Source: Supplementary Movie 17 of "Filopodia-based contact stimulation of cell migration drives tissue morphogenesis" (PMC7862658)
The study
The authors remove Drosophila pupal testes about 33 h after puparium formation, culture them ex vivo and film the nascent myotubes (muscle precursor cells), which at this stage move as a group over the testis surface. They use RNAi, inhibitors and laser ablation to test what this movement needs.

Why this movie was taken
It compares close-ups of myotubes in wild type and after knockdown of one of two small GTPases. Three panels side by side, labelled in the frames: WT (left), rac2 RNAi (middle), cdc42 RNAi (right). LifeAct-EGFP, which labels F-actin, is shown in greyscale; it and the RNAi are expressed in muscle cells with mef2-Gal4. Spinning disc microscopy, probably projections of z-stacks taken every 2 min with a 63x objective; the printed clock runs from 0 to 60 min over 31 frames. Scale bar 20 µm. The direction of the testis tip in the panels is not stated.

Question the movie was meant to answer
Do cell shape, actin-rich protrusions and their behaviour over time, and the arrangement of neighbouring cells differ between wild type and each knockdown, and if so how?

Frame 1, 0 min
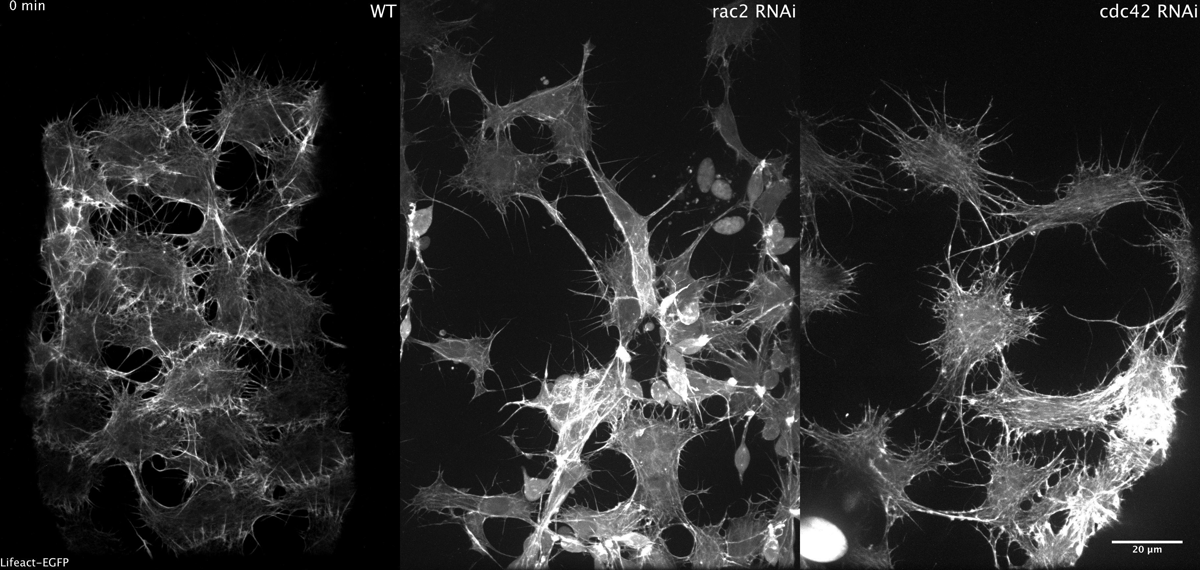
The myotubes that will form the testis's muscle sheath are spreading over its surface as a connected group, each cell gripping the substrate and meeting its neighbours through actin-rich protrusions. Earlier work indicates that these cells arrive from the genital disc and migrate beneath the pigment cell layer, relying largely on filopodia rather than broad lamellipodia. In many cells, Rac GTPases promote branched actin and Cdc42 promotes filopodia and polarity, so the two knockdowns ask which kind of actin control keeps the group moving and together.

At the start, wild-type myotubes form a nearly continuous sheet. LifeAct shows flat cells with bundles of F-actin, short spikes at free edges, and dense interdigitating filopodia where neighbours meet; filopodia also span some of the small gaps. The rac2-depleted cells are sparser and uneven: some are drawn into long, thin tethers, others are crowded together, and small, smooth oval bodies nearby may be rounded or poorly spread cells. The cdc42-depleted cells are also separated by large gaps, yet they still carry many filopodia, often pointing in several directions, so this knockdown has not abolished them. Several stay joined by thin strands. Whether these protrusions are productive, and whether the gaps close, one frame cannot tell.

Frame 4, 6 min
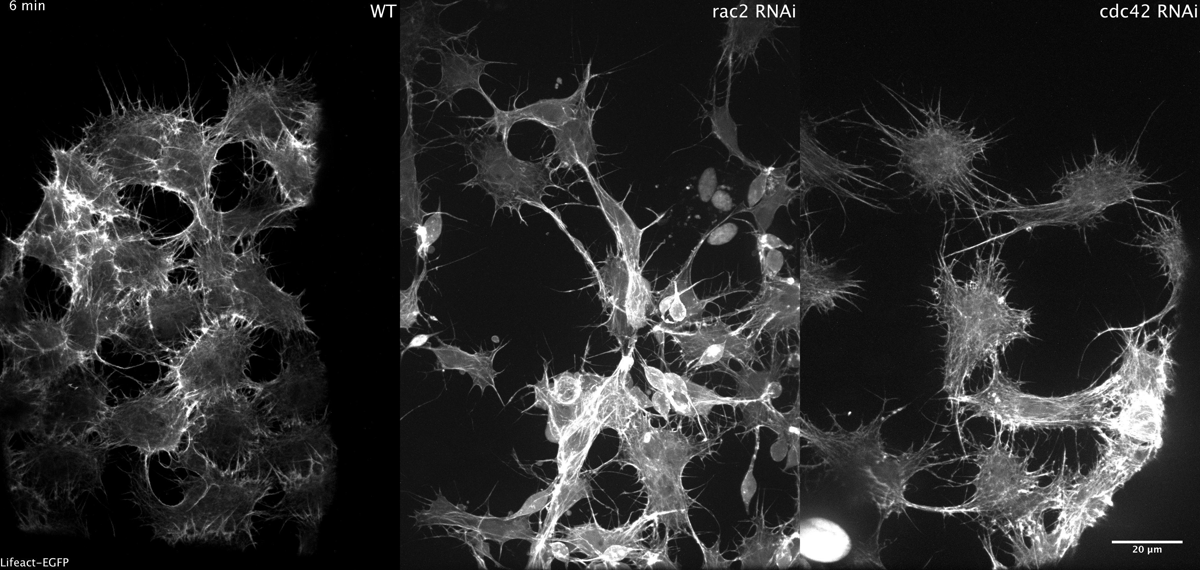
Wild-type myotubes are rebuilding their contacts within minutes while staying one connected group. The filopodia-filled end of the central gap seals as cells and fine protrusions cover it, so the gap shortens from about 33 to 21 µm. Bridges across the rest are lost, and its upper margin becomes a smoother, actin-rich arc as the gap rounds up. Such an arc suggests tension along the free edge, though LifeAct does not report myosin. A cell lower in the sheet keeps a dense fringe of short filopodia as bridges beside it thin out, so contacts are being exchanged, not simply accumulated. The gap opening at the side of the sheet may partly come from the testis rolling, because the whole sheet shifts.

The rac2-depleted cells largely keep their layout: long tethers persist and gaps stay open, with modest reshaping where cells crowd together. The cdc42-depleted cells change shape without closing up. One drawn-out cell gathers into a compact body still attached by a thin strand, and the central cell lengthens. Their filopodia are therefore dynamic, but over these six minutes they have not drawn neighbours together.

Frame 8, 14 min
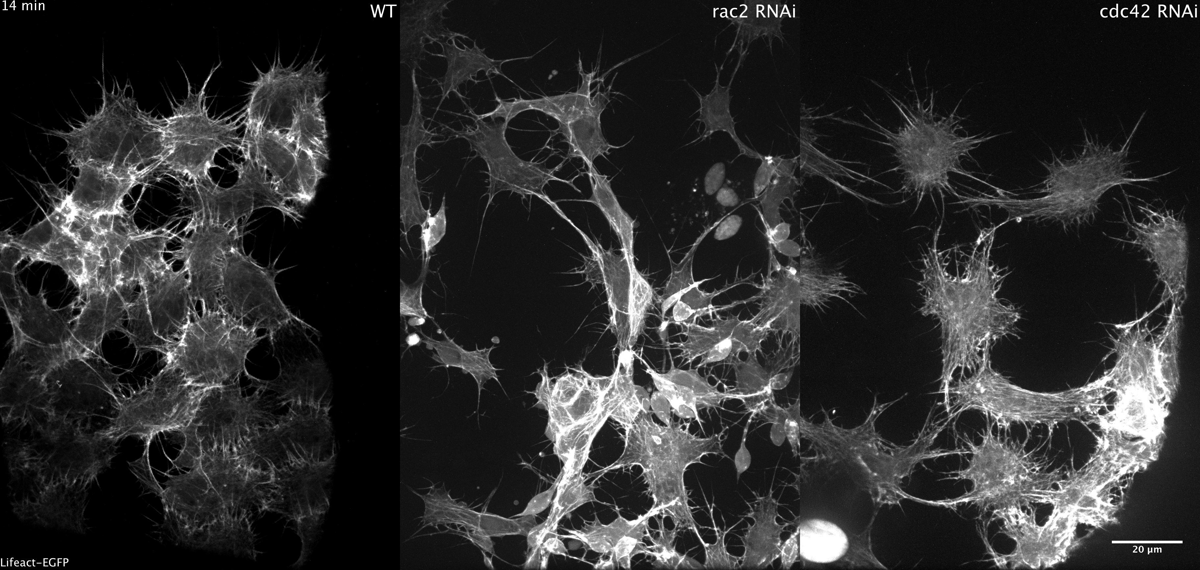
Wild-type myotubes are sealing some gaps while staying linked. The gap beneath the leading cells shrinks steadily, from about 260 to 70 µm², as the surrounding cells converge on it. The gap along the opposite flank loses about a fifth of its area. The central gap becomes shorter and broader with little change in area, and filopodia span it again, so the smooth arc noted earlier was transient. At the front, the broad dome resolves into two distinct, spiky cells held together by long filopodia. Closure is therefore local: cells probably trade contacts, with adhesion and contractility pulling gap edges inward, though neither is labelled here.

Rac2-depleted cells keep their tethered network and large voids. One upper cell narrows and elongates instead of spreading, consistent with poor contact turnover or weak spreading.

Cdc42-depleted cells keep bristling with filopodia. A long protrusion reaching into the large void withdraws, and the strand between the central cell and its upper neighbour shortens and reorients, yet the void stays open. Making filopodia is evidently not enough to close gaps here.

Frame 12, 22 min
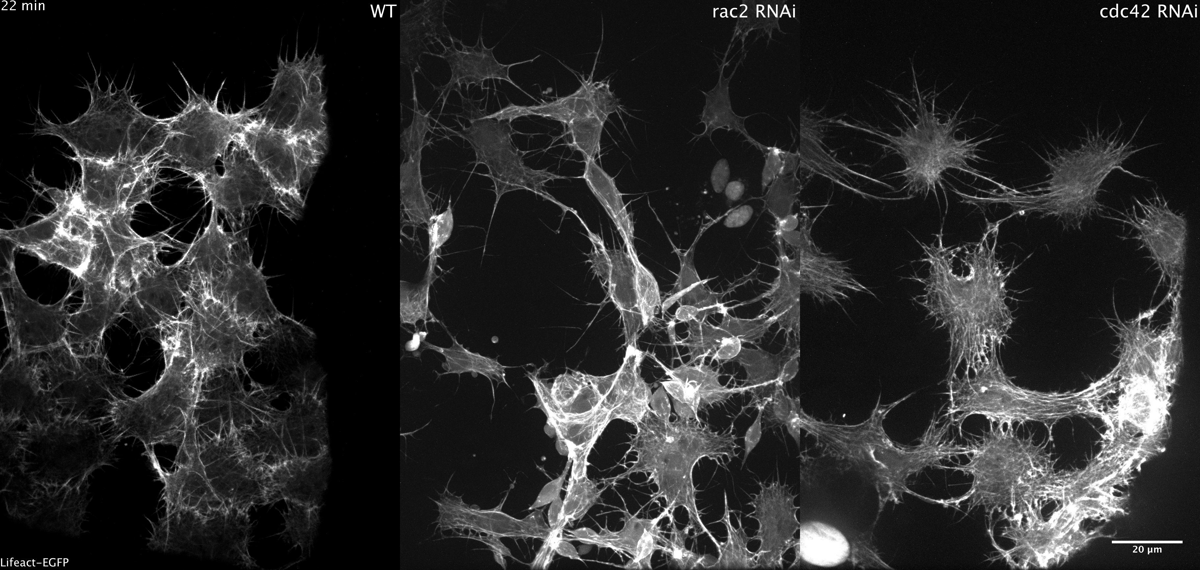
Wild-type myotubes are tightening some contacts while releasing others, so gaps are redistributed through a sheet that stays connected. Two leading groups that had been bridged by long filopodia now meet along a dense, actin-rich junction, and the small hole beneath it shrinks to a slit. A gap further back, beside a spiky cell, also nearly seals. Meanwhile a broad, interdigitated contact at the edge of the central gap breaks up within a few minutes, leaving one cell drawn to a pointed tip on its neighbour. That gap reopens, so its earlier narrowing was not committed closure; the flank gap widens too. The taut point and concave edges suggest tension pulling on the few remaining adhesions, probably actomyosin-based.

Rac2-depleted cells keep their long tethers and large voids, with only local reshaping.

Cdc42-depleted cells also barely move. The central cell becomes more compact and forms a rounded notch at its upper margin but stays tethered; filopodial activity still does not bring neighbours together.

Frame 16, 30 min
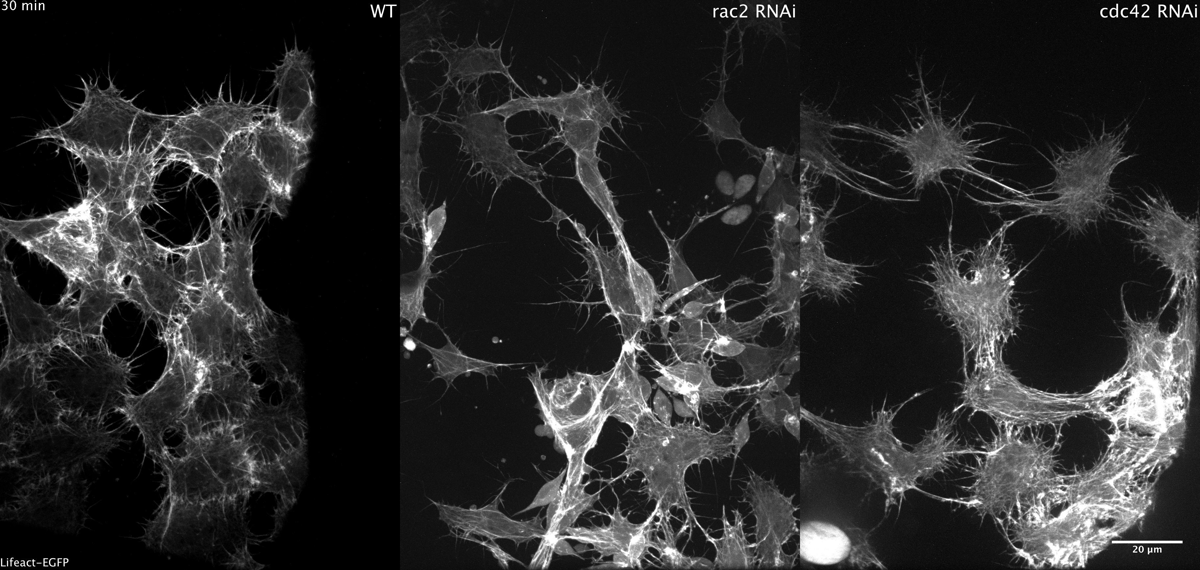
Wild-type myotubes are still redistributing gaps rather than closing them all. The slit between the leading groups is no longer distinct, but the central gap behind them, already reopening, becomes larger and rounder. Its edge is now mostly smooth and actin-lined, with fine filopodia still crossing it. This fits tension along the rim after adhesions let go, with filopodia probing for new contacts. Along the flank, one cell narrows into a column and the free margin curves inward; testis rolling may contribute.

Rac2-depleted cells keep their voids and the thick central tether, but the second tether beside it changes. Its continuous strand thins within a few minutes into a fine thread with small swellings and side spikes, still joined at both ends. Contacts here are weakened without being replaced, so the link is stretched or drained rather than used to draw the cells together.

Cdc42-depleted cells do remodel locally. The filopodial ladder linking the central cell to the bridging cell below gathers into a narrower column, and the notch in the central cell shrinks. Nearby, several strands thin out, leaving a few taut links. Contact turnover therefore persists, but the main void stays open, possibly because these protrusions and adhesions lack coordinated direction.

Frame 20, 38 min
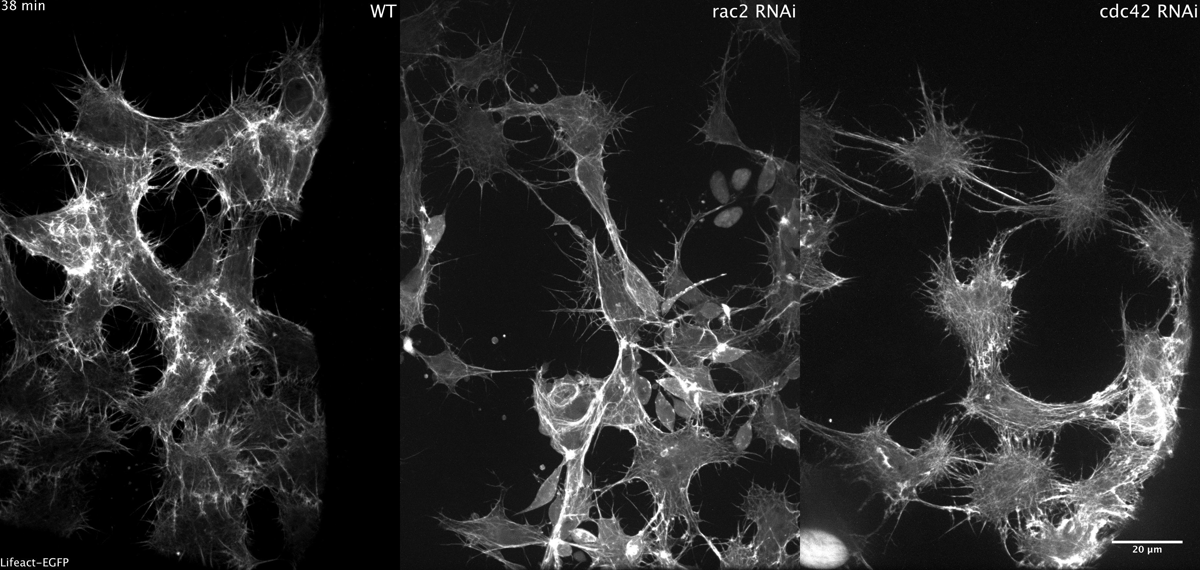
Wild-type myotubes keep reshaping the sheet under tension without losing its continuity. The central gap lengthens along the sheet and loses most of the filopodia that crossed it, while the cells beside it become drawn-out columns with smooth, actin-lined edges. Just behind it, a myotube becomes more compact, with a dense actin-rich fringe where it meets its neighbours, and the next gap back shrinks. The free edge between the two leading cells is pulled into a taut arc, probably by contractility between their anchored ends.

Rac2-depleted cells keep their thick tether, but the cell bodies at its lower end partly separate, leaving one with a sharp tip. Cells can thus slide past each other locally, yet the voids stay open.

Cdc42-depleted cells hardly move. The filopodial column below the central cell gathers into a narrower, shorter neck, while its small upper opening becomes an open notch. Such local contraction does not draw the group across the main void, and the opening beneath the bridging cell widens slightly.

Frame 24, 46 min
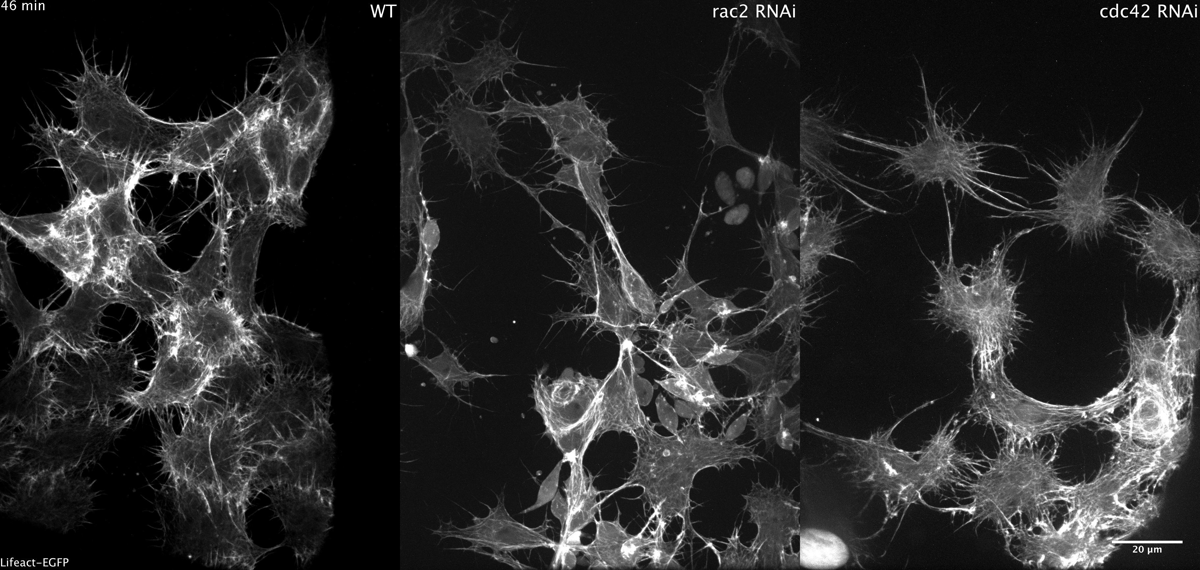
Wild-type myotubes are switching from pulling on gap edges to probing across them again. The central gap had a smooth rim and few crossing filopodia. Within about four minutes, long, partly branched filopodia grow into it from the front and side margins, and several reach across. A spiky protrusion then pushes in from one flank and makes the gap angular, but the gap keeps its length of nearly 30 µm and its area of a little over 400 µm². These contacts therefore form without drawing the edges together; they may be too few or too weak against the pull of the surrounding cells, though force is not measured. The next gap back does keep shrinking while spanned by filopodia, and short spikes sprout from the arc between the leading cells.

Rac2-depleted cells keep their thick tether and voids. The sharp-tipped cell at its lower end becomes blunter and spreads a modest fan of filopodia. Further along, a lower cell whose long process runs to the cells at its side grows a new branch from that process toward an upper cell, so depleted cells can still redirect a protrusion.

In cdc42-depleted cells, the notch in the central cell closes to a small hole, and the neck below merges into a smooth arc with the bridging cell. Filopodia persist, but the main void stays open.

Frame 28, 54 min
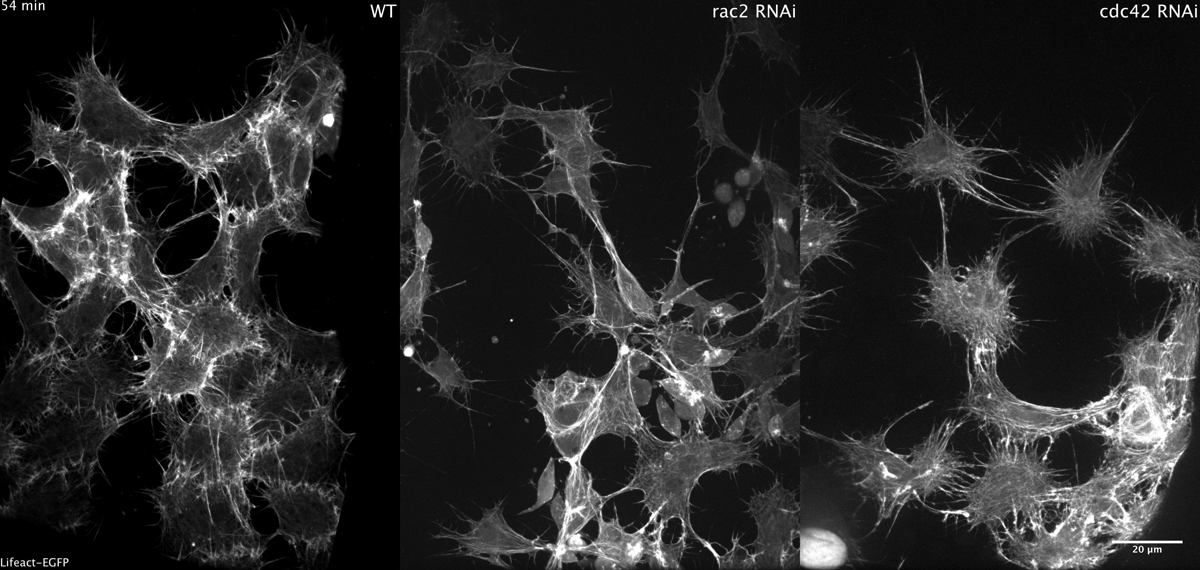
Wild-type myotubes are probing across the central gap while it keeps opening. A spiky protrusion from one flank keeps a bundle of filopodia attached to the opposite margin, dividing the opening in two, yet the gap grows by about a third and lengthens from 29 to 35 µm. In the next gap back, the thin bridge gives way and it joins the opening below, but the joined space does not grow and fills with crossing filopodia. The arc between the leading cells becomes deeper and smoother, and the flank stays concave. Contacts are probably loaded by contractility and fail when pull exceeds adhesion, although testis rolling may add to the stretch. At the outer edge of one leading group, LifeAct signal condenses within about four minutes into a compact bright body a few micrometres wide, perhaps a contracting or dying cell.

Rac2-depleted cells exchange a contact. The branch from the lower cell meets a fine process from the upper cell by about 50 min, forming a thin link roughly 35 µm long, while the process's older arm toward the side cells shrinks to a stub. The thick tether and the voids remain.

In cdc42-depleted cells, the upper cell loses several of the long filopodia directed toward its neighbour at the side, but its strand to the central cell persists. These protrusions turn over without pulling the cells together, and the main void hardly changes.

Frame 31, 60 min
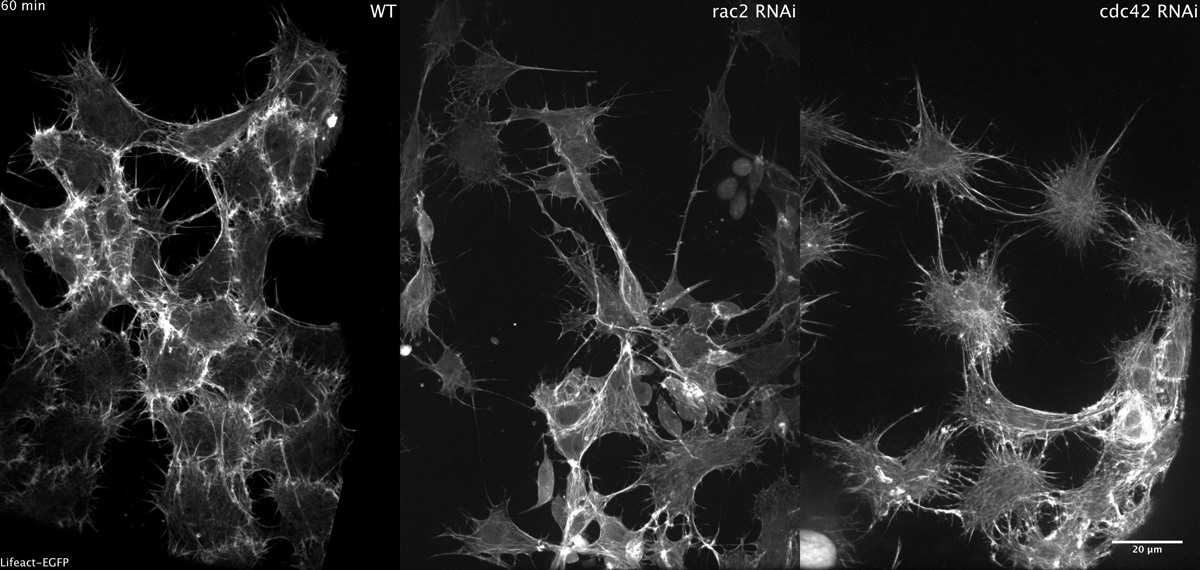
Wild-type myotubes end the hour still trading contacts within a connected sheet. The flank protrusion dividing the central gap broadens into a spiky lobe with a fan of filopodia. Its bundle to the opposite margin thins but holds, while that margin straightens. The gap stretches to about 40 µm long at a nearly constant area of some 560 µm², so probing has not become closure here, probably because pull from the surrounding cells exceeds these few adhesions. The next gap back does the opposite: it shrinks steadily, to less than half the area it had six minutes earlier on most measures, as myotubes around it advance with short filopodia.

Rac2-depleted cells keep their voids, the thick tether and the new thin link. In cdc42-depleted cells, the neck between the central and bridging cells draws out by a few micrometres and splits into separate strands as the central cell becomes rounder; the main void stays open.

Across the hour, wild-type cells turn contacts over while staying cohesive. Both knockdowns leave cells sparse: rac2-depleted cells thinly tethered, with occasional exchange of long links, and cdc42-depleted cells compact with filopodia pointing many ways. This fits Rac2 supporting spreading and broad cell contacts and Cdc42 directing protrusions, but the sparse starting layouts could themselves limit closure.

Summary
Testis myotubes spread as a connected sheet, using actin-rich filopodia to test, form and release contacts with each other. Contractility probably loads these contacts: myosin II is needed for this migration and is found in myotube filopodia at a later stage (PMC5769643), but neither force nor myosin was measured here. Wild-type gaps had different fates. The gap beneath the leading cells shrank from about 260 µm² at 6 min to a slit at 22 min and was gone by about 26 min. The central gap shortened in the first 6 min, held near 190 µm² until about 18 min, then opened to about 350 µm² at 30 min and 560 µm² at 60 min, even after filopodia bridged it from about 42 min. The next gap back widened until about 32 min and then mostly closed. The sheet nevertheless stayed joined.

Rac2-depleted cells mostly kept wide voids and one thick tether. A second tether thinned to a beaded thread between 22 and 30 min, and from about 50 min a lower cell exchanged its link to cells at its side for a thin one to an upper cell. Cdc42-depleted cells kept making filopodia, but by 14 min a drawn-out upper cell had become compact. By 46 min the central and bridging cells lined a smooth arc around a void that never closed, and by 60 min the neck joining them was drawn out into strands. Testis rolling may explain some wild-type displacement.

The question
Yes, all three differ. Wild-type cells are flat and closely packed, with interdigitating filopodia whose contacts turn over within minutes (0, 14, 30, 46 min). Rac2-depleted cells are uneven, some stretched into tethers and others crowded; they still carry spikes and occasionally exchange long links, but voids persist (0–60 min). Cdc42-depleted cells become compact and star-like, with many filopodia pointing in several directions and a few strands between neighbours (14–60 min).

The movie answers partly. Shape and arrangement differ clearly, but protrusion dynamics are not quantified and each condition is one field; a wider companion movie shows a rac2-depleted sheet that is denser toward its base than this field. Both knockdowns are already sparse at 0 min, so it cannot separate defective contact-making from low cell number or earlier migration failure.

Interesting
1. Wild-type gaps in one sheet go opposite ways: the front gap seals, the gap behind the central one widens and then mostly closes, and the central gap roughly triples although filopodia bridge it. Adhesion and tension may be near balance and tip locally. The area changes are clear, the mechanism uncertain, and rolling could stretch the sheet. Cutting the rim and measuring recoil, with myosin and cadherin reporters, would test it.

2. Cdc42-depleted cells keep a smooth concave actin arc along the bridging cell, which extends into the neck of the central cell by 46 min. They may still generate tension but lack directed protrusions to close the space. I am moderately sure of the arc, less so of tension. Recoil after cutting it, or acute Rho kinase inhibition, would tell.

3. In rac2 RNAi, a lower cell's process branches toward an upper cell, meets a fine process from it at about 50 min, and its older arm then shrinks to a stub. Depleted cells may still make and exchange long-range contacts, or residual Rac activity may suffice. The sequence is clear across frames, but adhesion at the meeting point is not shown, and projection could hide a difference in depth. Mosaic two-colour labelling and combined Rac knockdown would test this.

